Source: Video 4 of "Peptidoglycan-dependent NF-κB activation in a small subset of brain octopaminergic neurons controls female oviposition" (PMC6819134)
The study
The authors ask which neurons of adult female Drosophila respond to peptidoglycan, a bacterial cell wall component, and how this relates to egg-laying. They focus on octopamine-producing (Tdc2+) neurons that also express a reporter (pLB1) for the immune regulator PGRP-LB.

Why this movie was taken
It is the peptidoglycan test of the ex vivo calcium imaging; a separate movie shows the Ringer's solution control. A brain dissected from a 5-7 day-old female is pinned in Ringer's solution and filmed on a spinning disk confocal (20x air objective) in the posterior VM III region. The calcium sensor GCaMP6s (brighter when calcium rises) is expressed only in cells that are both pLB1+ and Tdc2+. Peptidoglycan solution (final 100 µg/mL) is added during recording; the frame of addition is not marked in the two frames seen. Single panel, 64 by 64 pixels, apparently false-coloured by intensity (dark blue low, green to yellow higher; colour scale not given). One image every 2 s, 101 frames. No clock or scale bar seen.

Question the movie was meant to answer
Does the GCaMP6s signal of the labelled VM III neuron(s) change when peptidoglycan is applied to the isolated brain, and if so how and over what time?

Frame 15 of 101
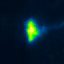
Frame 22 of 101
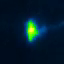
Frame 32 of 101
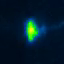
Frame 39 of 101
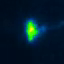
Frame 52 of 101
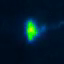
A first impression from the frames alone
The neuron's calcium signal falls in two separate phases, with a plateau between them. By my earlier readings, the GCaMP6s signal in the cell body is steady until about 38 s and drops to about 88% of its start by 46 s. It holds until about 72 s, slides to about 78% by 110 s, and then stays level to the end. The contact sheets agree: the cell dims clearly between frames 18 and 26, again between frames 39 and 61, and little after that. Bleaching at constant light should slow smoothly, so a plateau followed by a faster loss needs another cause. The neuron may first lose calcium entry quickly, by reduced firing or hyperpolarisation, and then more slowly as peptidoglycan penetrates the brain sheath or acts inside the cell. Two small focus shifts are the main alternative. The background asks whether the signal changes, but does not predict two phases.

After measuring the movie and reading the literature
A fly neuron dims in two separate steps
In one recording of one fly brain neuron given a bacterial cell-wall component, the calcium signal falls quickly, nearly levels off and then falls again; the quick fall matches the response the paper reports, while the second could be a slight loss of focus.

Peptidoglycan is reported to quieten octopamine neurons that control egg-laying. This movie shows one such neuron in an isolated brain. The first reader saw its calcium signal fall in two steps, and suggested fast and slow routes of action. No marker insensitive to calcium and no image stack exist for this recording, so what causes either step cannot be tested here.

The shape is there in this one cell. It loses about 8-11% between 38 and 46 s, almost levels off until about 72 s, falls to 75-80% by about 110 s, then stays flat. Two steps fit better than one under four of four colour conversions, and the Ringer cell shows no such preference in eight of eight traces. Three results weaken this: the start is not steady but loses 4-6% in 15 s; my first fits gave smaller support; and a slowly wandering random trace favours two steps as strongly in 10% of 50 runs.

The first fall most likely is the paper's own finding. Its mean trace drops over about four points after peptidoglycan and flattens, with no change in Ringer's solution. The addition frame is unmarked in the movie, so the match is inferred. The fall is also much larger than the mean of about 3%, so this cell is unusual or some light was lost optically.

The second fall is unresolved. The cell starts to drift at the first drop and ends about 0.6 pixel to the side and 0.45 pixel up. Registration does not remove the fall, but the rim ends dimmer than the core under four of four colour tables, negligibly so in one. That leans towards a change in focus or shape. Against this, sideways drift does not follow the pauses in dimming, the core dims too, and movement in depth was not measured. I put focus or shape at 0.55, real calcium decline at 0.35 and bleaching at 0.1.

No other movie repeats the pattern (0 of 3), and none is a second ex vivo peptidoglycan test. The published mean of 12 brains slips only slightly late on, within its error bars. Fig. 8D seems to show this same cell, perhaps at a late time; the figure supplement is only a scheme.

The closest paper is the source itself. Lipopolysaccharide on fly muscle also has two phases, but with the opposite second direction. What remains new is a second dimming in one cell, with untested cause. The 12 individual traces aligned to addition, or a red marker, would decide it.

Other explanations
1. Real second calcium decline, 0.35 for the second loss. For: it survives registration, the core also dims, and its timing differs from lateral drift. Against: 1 cell, rim loses more than core, no comparable second phase in the mean of 12.
2. Bleaching, 0.1 for the second loss. For: an early 4-6% fall looks like it. Against: faster loss after a near plateau, flat last 90 s, Video 3 rises.
3. Optical or mechanical effect of adding fluid, for the first loss, 0.35. For: whole-field changes in Videos 1 and 2, drift onset, unusually large drop. Against: mean Ringer trace is flat (n=10).
4. Slow random wander without distinct phases: not excluded by the BIC test (10% of 50 runs as extreme), disfavoured by a post hoc plateau score (0 of 50).
5. Lateral drift from a fixed ROI: rejected as the whole cause (registered ROI gives the same losses).
6. Colour table: rejected for the trace shape (4 of 4 conversions), but it does affect percentages and the core-rim contrast.

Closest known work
Nearest: PMC6819134 (source, opened). Same experiment and the fast, lasting drop. Left as new: only the second loss, in 1 cell, whose cause is untested.
PMC11943570 (opened by keyword): LPS on Drosophila larval muscle hyperpolarizes in under 1 s, then slowly depolarizes. Same: direct two-phase bacterial effect. Differs: molecule, tissue, voltage, and opposite second phase.
PMC5365318 (opened by keyword): earlier peptidoglycan and egg-laying study; returned passages show no calcium imaging of these neurons.
PMC9518861 (opened by keyword): movement relative to the image plane alters GCaMP intensity; the basis of the focus rival.
PMC8698716, PMC9779748 (not opened, abstracts): rapid LPS hyperpolarization of Drosophila muscle.

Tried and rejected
Rejected as the source of the trace shape: colour conversion (4 tables), single or double exponential, a single broad step, sharp step plus exponential, lateral drift, frame 43 speck. Not rejected: axial focus change and slow random wander. Inconclusive: lamp change (background near zero), template blur and mismatch (control mismatch also rises), neurite trace (too noisy). My earlier statement that dimming was uniform in core and rim used one colour table; over four tables the rim ends lower, so I withdrew it.

